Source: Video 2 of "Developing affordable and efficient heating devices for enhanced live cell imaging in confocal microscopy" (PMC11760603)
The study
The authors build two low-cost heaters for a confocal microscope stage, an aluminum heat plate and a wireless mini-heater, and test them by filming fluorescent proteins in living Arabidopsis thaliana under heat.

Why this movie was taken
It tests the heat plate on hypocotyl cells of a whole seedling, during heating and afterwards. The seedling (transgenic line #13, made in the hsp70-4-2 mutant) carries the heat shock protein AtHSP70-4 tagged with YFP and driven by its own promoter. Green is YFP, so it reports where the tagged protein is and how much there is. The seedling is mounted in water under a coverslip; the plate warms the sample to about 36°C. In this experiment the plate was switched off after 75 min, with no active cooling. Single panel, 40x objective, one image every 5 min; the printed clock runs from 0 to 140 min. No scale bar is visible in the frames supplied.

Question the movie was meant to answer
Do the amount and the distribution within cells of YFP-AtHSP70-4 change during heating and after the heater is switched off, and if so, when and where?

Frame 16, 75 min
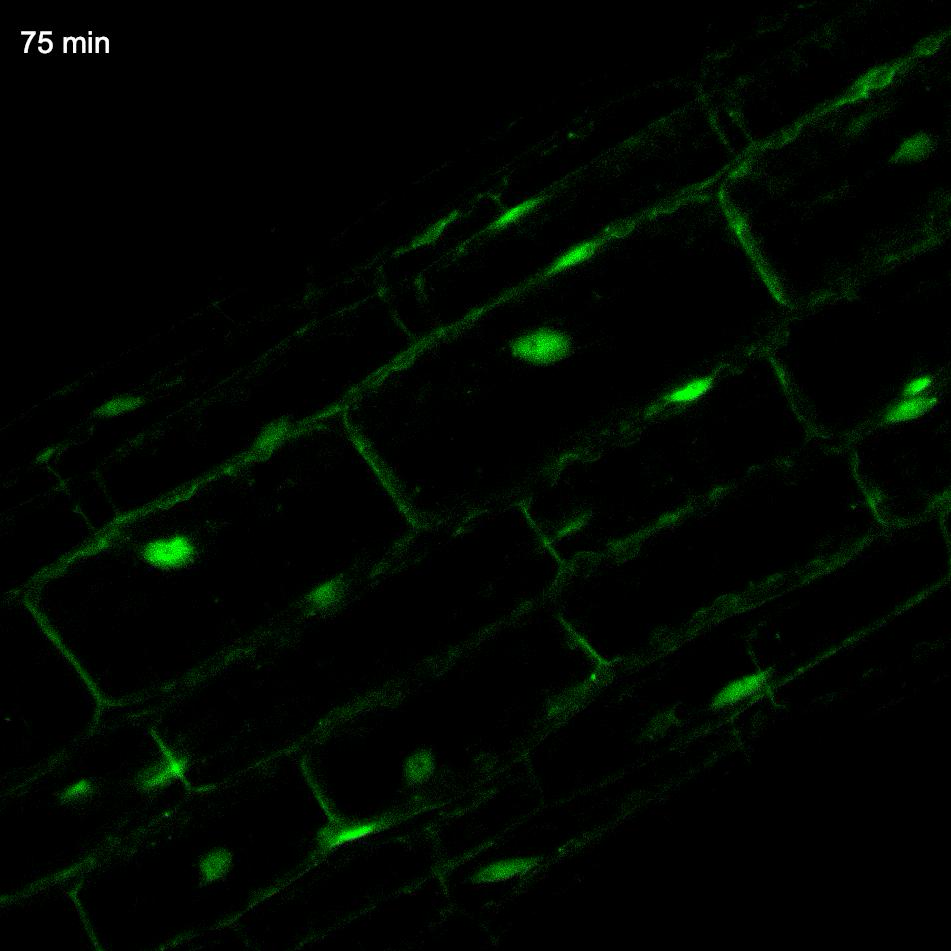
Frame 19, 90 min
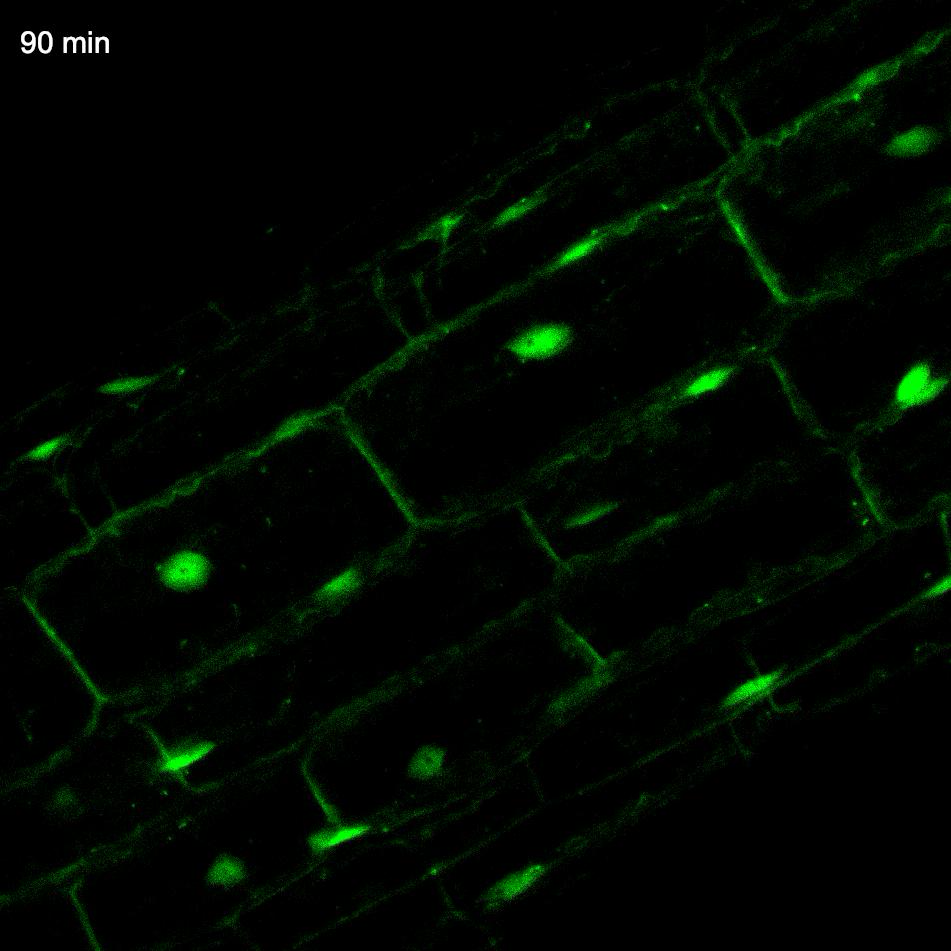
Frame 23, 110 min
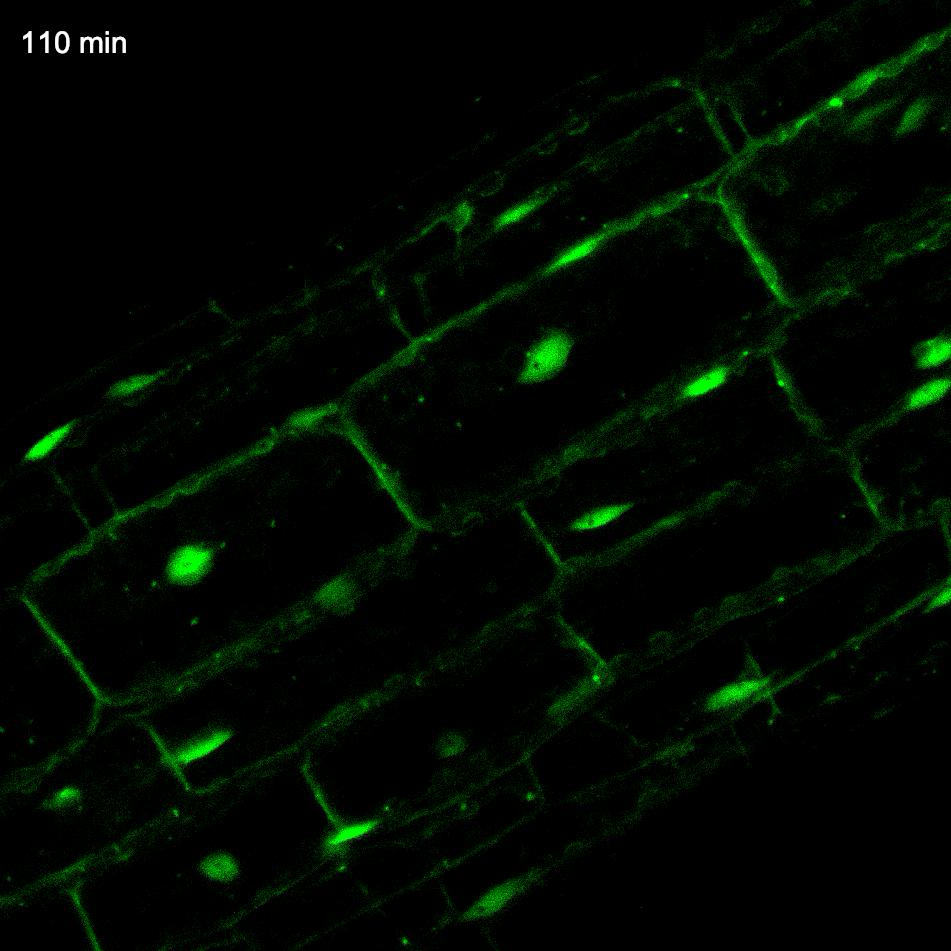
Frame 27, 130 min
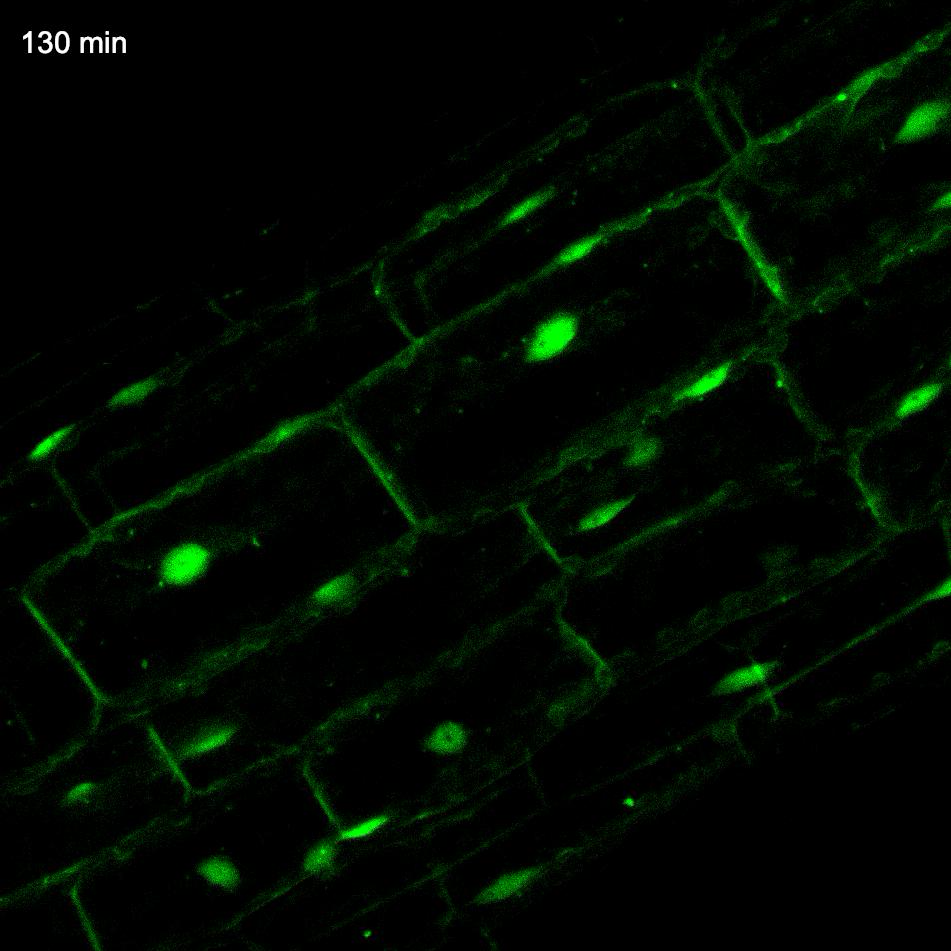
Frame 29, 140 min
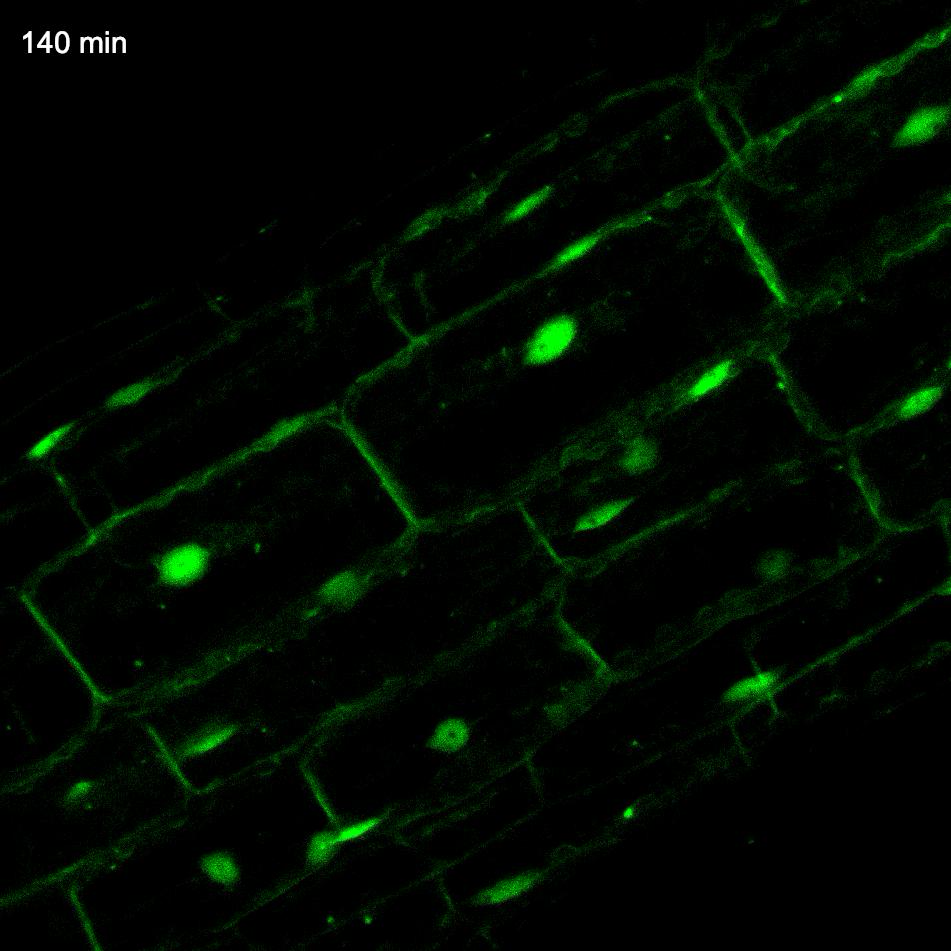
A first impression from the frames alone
Small puncta multiply only after the plate is switched off, then become fewer. The frames show few isolated puncta during heating (at most about five per frame by the earlier counts). They jump to 15-18 at 85-90 min, reach about 30 at 95-110 min, and fall to about half that by 140 min. Most last a single frame. Foci driven directly by heat should appear during warming and dissolve on cooling, so this order is the reverse of the simple expectation. One guess is a recovery-phase chaperone state, with HSP70 joining small aggregates once enough has been made. Alternatives are mobile autofluorescent organelles, cytoplasmic strands seen in cross-section, or small bodies that pass visibility only because overall signal has risen.

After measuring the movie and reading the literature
HSP70 specks multiply after heater switch-off
In one heated Arabidopsis seedling, small fluorescent dots in the stem cells are sparse during warming, become about twice as common relative to overall brightness within 15 min of the heater being switched off, and then thin out modestly; the authors already mention the dots, and the movie cannot tell cooling from elapsed time or rising protein as the cause.

What cannot be tested comes first. There is no untagged seedling, free YFP, marker, z-stack or plate cooling curve in the paper or supplements, so neither the identity of the dots nor cooling as their cause can be settled, and everything below is one seedling.

The dots themselves are real: round, isolated specks over the vacuole, beside the two large nuclei and along walls. A detector for compact, round spots finds about 1 per frame before 25 min, 11 at 40-75 min, 22-23 at 80-85 min, 41 at 90-125 min and 34 at 130-140 min.

Overall YFP rises too, and the raw count follows it at r=0.95 up to 120 min. With thresholds scaled globally the count still goes from 11.8 to 25.8, and with thresholds scaled tile by tile from 13.9 to 30.1. Dots pasted into heating frames at local brightness are found 31-37 times of 37, so sparse early counts are not blindness. Against this, the 85 min frame dimmed to earlier brightness shows no excess over 45 or 65 min, so the rise is secure only from 90 min. It is also uneven: 32 of 50 tissue tiles rise and 11 fall; of four outlined cells two rise clearly, one slightly and one not at all.

The first reading needs three corrections. Dots are not confined to the time after switch-off: some appear at 35-60 min and two longer tracks start at 70 min. They are not all fleeting: 338 of 479 tracks are single detections, but re-detection after 5 min is several times chance and one track spans 45 min. The late fall is modest, 50 to 31 between 120 and 140 min, and weaker when scaled.

Cause stays open. Video 1, continuously heated, has few dots although 44 of 46 injected ones are recovered, but it is cotyledon. Continuously heated hypocotyls in Supplementary Fig. 4C show no obvious crowd of dots, at low printed resolution.

The authors already write that 'small cytoplasmic speckles emerged in some seedlings during this phase'. Plant heat-shock granules are reported to contain HSP70, and yeast Hsp70s occupy and help clear stress granules. This check adds only numbers, so I score it low. The deciding test is hypocotyls kept at 36 C beside cooled ones, with untagged controls.

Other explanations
1. Time and HSP70 dose, cooling irrelevant (about 40% for the timing). For: r=0.95 with brightness; dots begin before switch-off; scaled count rises during heating. Against: globally scaled count is flat at 40-75 min then doubles; local scaling leaves the rise; Video 1 at 75-90 min of continuous heat has few dots, but in another tissue; water-bath hypocotyls at 90 and 150 min show no obvious crowd of isolated dots but do show dotted wall texture at low printed resolution.
2. Pure visibility artefact (about 8% as full explanation). Against: global and local scaling, dimming, and 31-37 of 37 injected dots recovered in heating frames. For: no excess at 85 min after dimming.
3. Autofluorescent or light-induced bodies without HSP70 (about 20%). Test needed: untagged seedling and spectra; not available.
4. Cytoplasmic strands in cross-section (about 10% for the bulk). Some dots lie on strands; dots recurring in place argue against it for tracked ones.
5. Focal-plane shift at 75-90 min (about 15% as contributor). Black fraction falls 0.585 to 0.533 at 80-85 min; position and sharpness steady. A z-stack would be needed.
6. Debris or microbes in the water: minor, 0-4 off-tissue dots per frame.

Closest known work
Nearest: PMC11760603 (source, opened), same speckles in recovery, uncounted. New here only: counts, brightness correction, persistence, pre-switch-off dots.
PMC7396158 (opened): BOB1:GFP heat-shock granules in Arabidopsis roots; says such granules are reported to contain HSP70; longer 37 C heat gives fewer, larger granules. Differs: another protein and organ, granules form during heat, no recovery filmed.
PMC4536325 (opened at passages): yeast Hsp70s (Ssa1, 2, 4) colocalise with stress granules and Hsp70 function is needed for efficient granule clearance in recovery. Differs: yeast, azide stress, Hsp70 shown with a marker.
PMC7674640 (abstract only): Arabidopsis chloroplast granules that, like cytoplasmic ones, disappear when stress ceases; opposite timing.
PMC3526589 (abstract only): heat-induced insoluble Hsp70 structures in animal cells.

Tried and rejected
First loose detector picked up wall texture; compactness and roundness criteria added. Manual following of two dots abandoned because it jumped between objects. Visibility explanation tested by global and local scaling, dimming and injection; rejected from 90 min, not at 80-85 min. Drift and duplicate frames not found after 75 min. Needed but impossible here: untagged control, markers, z-stack, cooled versus continuously heated hypocotyls. Eight searches, openly licensed papers only, matched on title and abstract.

